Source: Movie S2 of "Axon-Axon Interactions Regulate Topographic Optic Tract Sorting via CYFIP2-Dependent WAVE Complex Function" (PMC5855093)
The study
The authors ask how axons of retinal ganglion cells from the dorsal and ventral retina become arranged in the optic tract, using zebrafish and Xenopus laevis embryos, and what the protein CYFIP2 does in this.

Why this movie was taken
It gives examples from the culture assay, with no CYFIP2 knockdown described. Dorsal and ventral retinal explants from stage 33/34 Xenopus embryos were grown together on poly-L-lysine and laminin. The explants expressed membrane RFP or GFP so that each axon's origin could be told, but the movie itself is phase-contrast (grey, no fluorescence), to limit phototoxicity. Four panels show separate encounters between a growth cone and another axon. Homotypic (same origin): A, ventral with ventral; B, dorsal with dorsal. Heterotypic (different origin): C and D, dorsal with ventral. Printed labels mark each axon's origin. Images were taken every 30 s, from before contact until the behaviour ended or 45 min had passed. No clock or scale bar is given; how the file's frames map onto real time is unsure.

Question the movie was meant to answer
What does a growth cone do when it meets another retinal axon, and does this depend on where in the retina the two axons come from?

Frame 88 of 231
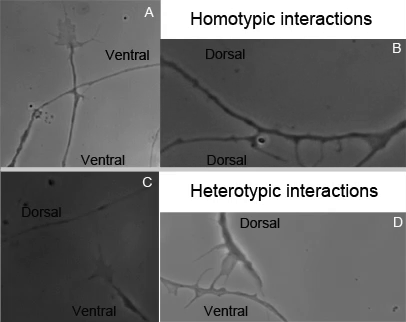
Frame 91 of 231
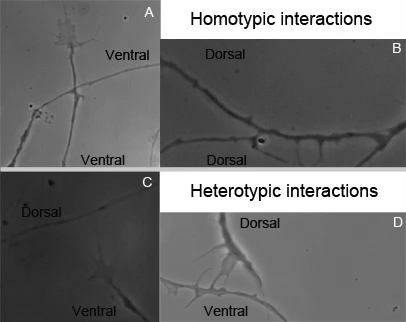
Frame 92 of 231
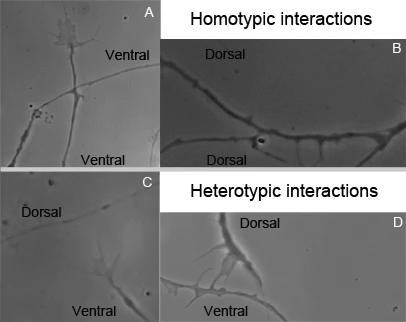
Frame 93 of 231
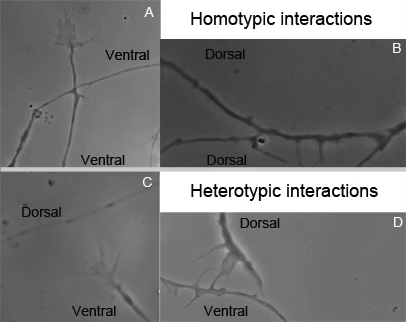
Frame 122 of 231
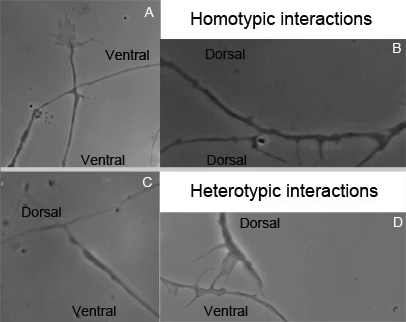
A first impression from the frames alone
The ventral growth cone loses its veil at fine-process contact, pulls hard on the dorsal axon, and only then retracts. Frames: by 106 the spread veil has become a few narrow branches with thin processes at or near the dorsal shaft. At 112 the shaft is kinked at two places and the growth cone body is a compact swelling. By 119-122 the branches have become one tapered process, and by 125 the front is pulling back. Inference: thin processes may be enough to start loss of branched actin, and the contractile phase first acts through adhesions that hold. Avoidance would then be a sequence of adhesion, veil loss, contraction and withdrawal, not failure to adhere. Other work places CYFIP2 in the WAVE complex, so veil loss is a plausible step for it, but nothing here tests that.

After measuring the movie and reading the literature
Growth cone tugs the other axon before retreating
In the one filmed retreat, a ventral retinal axon tip held a dorsal axon by thin threads and bent it while still moving forward, let it straighten, and only then withdrew; a same-type pair that bundled also pulled strongly, so pulling does not mark avoidance.

What could not be tested comes first: there is one retraction event on film, with no marker for force, actin, myosin or CYFIP2. Everything about cause is inference.

A ventral retinal growth cone meets a dorsal axon, changes shape, bends that axon, and withdraws. The first reader saw this in outline; the timing and meaning need correction.

Contact is later than stated. At frames 99-102 a long process still stops just short of the dorsal shaft; the gap closes at about 103, and the left-hand processes arrive at about 106-107. The broad veil gives way at about 105-107, which fits loss triggered by contact. But the same cone had lost most of its veil between 93 and 99, before any visible touch, and regrown it by 102. Pale areas also return at 109-116, and only from 117 does the measure stay at zero (to frame 122). One fluctuating veil cannot show cause.

The bending is real. A fixed spot does not move, and the dorsal shaft is still to about 1 px until 104. Two kinks at the attachment sites grow together to about 11 px by 117, while the shaft between them hardly moves. Meanwhile the body of the growth cone moves forward, not back. This is pulling during advance, not the start of retraction. The kinks largely relax by 121, with 3-5 px left at 123-125, while a process stays attached until about 128 and its contact slides along the shaft. Clear retreat follows from about 127.

Is pulling part of avoidance? Of the four encounters, two bend the partner by about 10 px or more. Panel B, dorsal on dorsal, does so with its veil open and then bundles, although another growth cone helps to lift that axon late on. Panel C does so and retreats. Panel A, which crosses, moves its partner by 2 px or less, and panel D, heterotypic tracking, shows no sustained bend. So pulling neither marks avoidance nor accompanies every heterotypic contact. In the CYFIP2-knockdown movie thin contacts hold for long times without retreat.

The paper names panel C a retraction, and Fig 2H pictures a cone reduced to a tapered process before withdrawal. Figs 3, 4, 6, 7 and S2 score contacts, filopodia, F-actin and granules, not partner bending; the passages searched do not mention it. More F-actin on contact does not favour a simple loss of actin. Veil loss before retraction is standard in collapse, and tension-driven bending and sliding of axon contacts is established. What is left is one clear example of known mechanics inside a reported response. Many encounters scored for veil area and shaft bend, before and after contact, would decide it.

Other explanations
(1) The veil cycles on its own and contact is coincidental. FOR: five-fold shrinkage at 93-99 before contact, regrowth by 102. AGAINST: the veil is gone from 117 to 122 only after contact. About 45%; undecided.
(2) Pulling comes with adhesive contact whatever the outcome. FOR: B pulls and bundles, C pulls and retreats. AGAINST: A crosses with 2 px or less of bend and D tracks with no sustained bend, so pulling is not universal; part of B's lift comes from another growth cone on the right, and the column trace may pick up the incoming axon. About 70%, 2 of 4 panels.
(3) Drift, focus or self-movement of the dorsal axon. AGAINST: fixed spot and middle shaft still, kinks at process sites. About 7%.
(4) Retraction from failed traction or overstretch rather than recognition. Cannot be separated with one event.
(5) Loss of branched actin through CYFIP2/WAVE. Untested. The paper finds MORE phalloidin and filopodia in growth cones in contact, against a simple net loss, though in fixed cells with outcomes pooled. About 15%.

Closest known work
Nearest: PMC3705140 (opened). NG108-15 growth cones: all collapses begin with lamellipodium loss while filopodia persist, then retraction by contraction (14 of 25) or a halt. Same: veil loss, spiky cone, tethers, withdrawal. Different: no axon partner. Left as new: in one retinal encounter, the partner axon is visibly bent during advance and relaxes before retreat.
PMC5478281 (opened): mouse olfactory axon junctions slide and zip or unzip with tension; growth-cone pull is named as a source of tension. Same: bent shafts, sliding contact. Different: shaft-shaft, no repulsion.
PMC5855093 (source, opened): reports retraction and contact times, not the pull.
PMC2034605 (abstract only): force of filopodia and lamellipodia. PMC5157111 (abstract only): optic tract sorting, no contact mechanics.
Raper and Grunewald 1990 is cited by the source but was not readable here, and could contain the same behaviour.

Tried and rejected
Drift or focus change. Two earlier veil segmentations missed the pale veil; a check is used, with background patches noted. Tracer slips discarded. Shaft bending as a rule for all encounters: rejected, A shows 2 px or less and D no sustained bend. Shaft bending as specific to avoidance: rejected, B bends and bundles. Fig 2H as the same event as panel C: rejected by eye (side branches, persistent curve). No micrometre values, because panel C has no scale. Eight literature searches found no paper describing a partner axon pulled before contact repulsion; this covers open titles and abstracts only.

